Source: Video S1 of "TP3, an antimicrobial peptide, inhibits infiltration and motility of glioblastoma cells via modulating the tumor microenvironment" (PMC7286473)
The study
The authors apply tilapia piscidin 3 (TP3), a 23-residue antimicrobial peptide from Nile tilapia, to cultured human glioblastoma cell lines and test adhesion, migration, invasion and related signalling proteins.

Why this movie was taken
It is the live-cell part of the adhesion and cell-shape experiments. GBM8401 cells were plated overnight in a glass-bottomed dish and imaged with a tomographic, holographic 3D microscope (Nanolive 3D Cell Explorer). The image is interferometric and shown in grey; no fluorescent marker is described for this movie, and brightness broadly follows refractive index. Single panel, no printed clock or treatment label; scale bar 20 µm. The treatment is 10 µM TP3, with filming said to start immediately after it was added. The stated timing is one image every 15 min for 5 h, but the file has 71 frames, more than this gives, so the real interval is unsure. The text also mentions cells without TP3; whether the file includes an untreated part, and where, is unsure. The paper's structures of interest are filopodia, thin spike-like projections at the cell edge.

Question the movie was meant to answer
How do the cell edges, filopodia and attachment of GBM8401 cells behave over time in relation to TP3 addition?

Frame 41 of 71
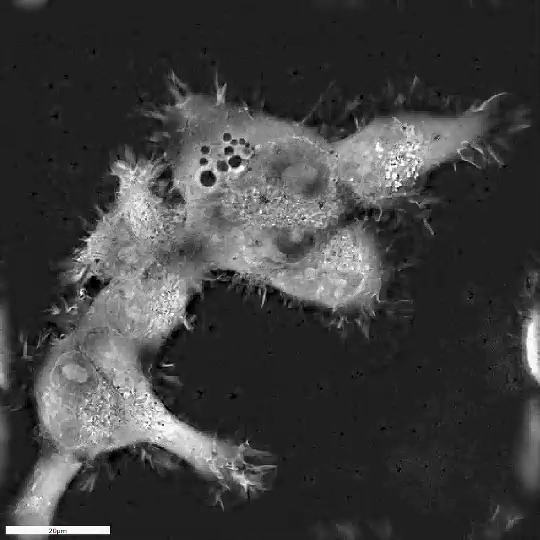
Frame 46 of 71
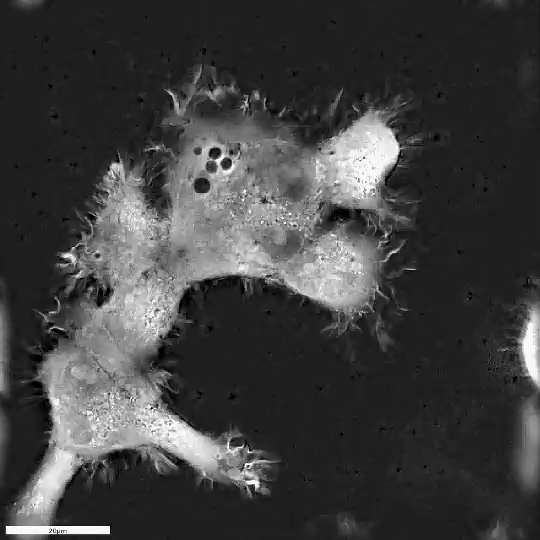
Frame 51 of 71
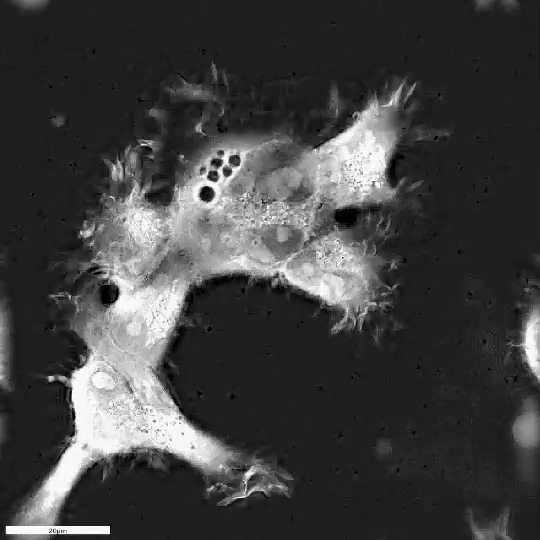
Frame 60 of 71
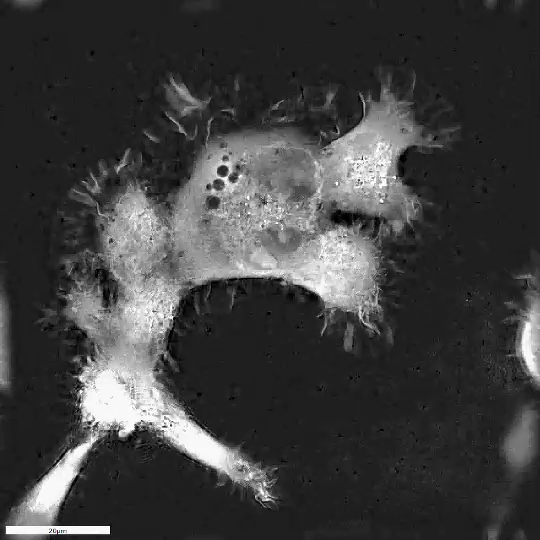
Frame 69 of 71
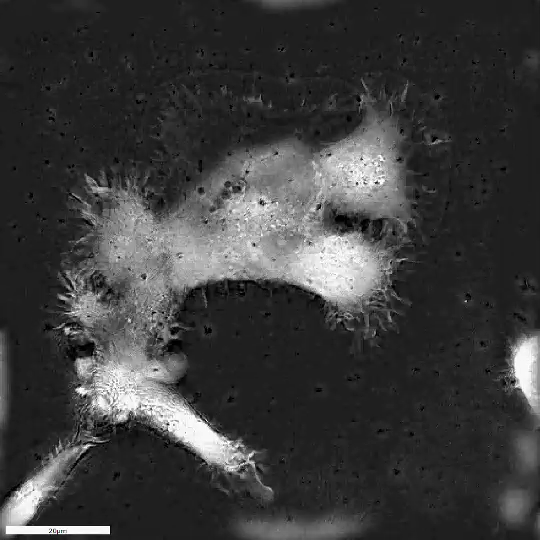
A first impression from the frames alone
Fluid vacuoles stop maturing and persist as a stable juxtanuclear chain. Seen: the vacuoles first become fewer and larger while moving inward. From about frame 41 to 65, a handful of round, clear compartments sit beside the nucleus, the largest still roughly 2-3 µm, with dense cytoplasm between them. Established: macropinosomes usually shrink as membrane and fluid are recycled and as they fuse with lysosomes. Inference: even at the shortest plausible interval (5 h over 71 frames), the plateau lasts well over an hour, so late maturation or fluid efflux may be blocked. Impaired PIKfyve, a lysosomal defect, an early methuosis-like state or peptide loading of endosomes could each do this. It is not described in the background, which concerns edges and filopodia.

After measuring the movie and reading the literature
Fluid vacuoles linger but slowly shrink beside nucleus
In one glioblastoma cell, a cluster of fluid-filled vacuoles that formed near a ruffling edge stayed beside the nucleus for a long time, but five of the six vacuoles that could be followed were slowly shrinking, so the film does not show that their maturation has stopped.

What cannot be tested comes first. There is no untreated GBM8401 movie, no tracer or marker, no 3D stack and no sure frame interval. The evidence is one cluster in one cell, so neither cause nor mechanism can be assigned.

Within that limit the first reader saw something real. Fluid-filled vacuoles arise under a ruffling edge at about frames 16-17, become a crowd of small compartments, and by frames 33-41 are fewer, larger and nearer the nucleus. A chain beside the nucleus remains recognisable to frame 65.

The vacuoles have not stopped changing, however. Five of six that could be tracked were smaller by frame 65 than at frame 45, by two different size measures. The largest went from about 3.1 to 2.4-2.5 µm and the others from 2.4 to 1.8, 2.3 to 1.7, 2.4 to 2.1 and 1.6 to 1.15 µm. The four main ones lost about half their combined volume. Some results go the other way: the sixth vacuole enlarged at first and showed no net decline, and including it cuts the fall in volume to about 24% over frames 45-62; the largest was flat over frames 41-53, which explains the impression of a plateau. Added blur does not reproduce the shrinkage, and the edge of the largest vacuole stays sharp, but a vacuole leaving the displayed plane is not excluded. Frames after 65 were left out because the image changes there.

The simplest reading is slow macropinosome-like maturation. Identity and fusion are inferred. It is slow compared with mouse macrophages, where macropinosomes shrink to 20% of their volume in 15 min (PMC9203271), but that comparison crosses cell types. A full block or methuosis predicts retained or growing vacuoles; in U251 glioblastoma cells given MIPP they accumulate near the nucleus until the cell ruptures (PMC3118192). Here most shrink, and no rupture is seen.

The source paper does not mention vacuoles in the passages retrieved, the legend or the supplements. Figure 1D, the only other view of these cells by this method, shows no such chain with or without TP3. What is left as new is small: an unreported, long-lived vacuole cluster in one cell. The proposed arrest is not supported. A dextran pulse-chase with and without TP3 would show whether shrinkage is delayed at all.

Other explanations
1. A real delay, from TP3 or intrinsic to the cell (weak ion efflux, PIKfyve or lysosomal function): about 15%, TP3-caused about 4%. For: slow, v0 plateau, v6 not shrinking. Against: 5 of 6 do shrink. The needed test, an untreated movie, does not exist.
2. Complete stall, as first read: about 2%. Against: 5 of 6 fall. For: v6 only.
3. Early methuosis: about 2%. Against: the summed volume falls and the cell does not rupture in the movie, unlike MIPP-treated U251 cells.
4. Apparent shrinkage from focus: about 10% as the main cause before frame 65. Against: edge width hardly changes (0.19 to 0.21 µm), added blur does not reproduce the fall, slopes survive adjustment for rim contrast. For: core of v0 brightens from 18-32 to 49 at 60-65, which fits partial exit from the plane; this form was not tested.
5. Lipid droplets: very unlikely, since lipid would be brighter than cytoplasm (established optics) and these are darker.
1 and 4 may coexist with the best explanation.

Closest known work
Nearest, opened in passages: PMC9203271, macropinosome shrinkage by ion and water efflux, to 20% of volume in 15 min in mouse macrophages. Same: progressive shrinkage of fluid vacuoles. Differs: cell type, fluorescent tracer, far faster.
PMC3118192 (passages): in U251 glioblastoma cells MIPP-induced macropinosomes form at ruffles, fuse, move to the perinuclear region and accumulate until rupture. Same: ruffle origin, few-large outcome, perinuclear position. Differs: those accumulate, here 5 of 6 shrink.
PMC4329815 (review, passages): normal macropinosomes recycle; vacuolation results when recycling or lysosomal routes fail.
PMC6169148 (search in text gave no match; abstract opening): phase-lucent macropinosomes with TBM1 in colorectal cancer cells.
PMC6406555 (abstract opening only): TP4-induced necrosis in glioblastoma cells.
Left as new: only that a cluster of this kind, visible label-free, occurs in a GBM8401 cell in this movie and outlasts 24 frames. No paper linking TP3 to macropinosomes was found in the searches made.

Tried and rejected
Threshold plus watershed jumped between neighbouring frames and failed at frame 58; replaced by blob tracking with HD, then checked with an ERF fit (a first attempt, a check, crashed). My earlier draft left out v6 as noisy; it is the one tracked vacuole against shrinkage and is now counted. v5 (2 frames) and v7 (granule noise) are dropped. v0 after 65 and v3 after 67 jump to neighbours and are not used. The earlier argument that some vacuoles stay flat while others fall is weak for v3, which falls slightly by both measures to frame 60; the blur control now carries that point. The largest frame-to-frame difference in the file (11.80) is at 44-45, with abrupt retraction of the right-hand cell; a time gap is not excluded. No TP3 addition point was identified.

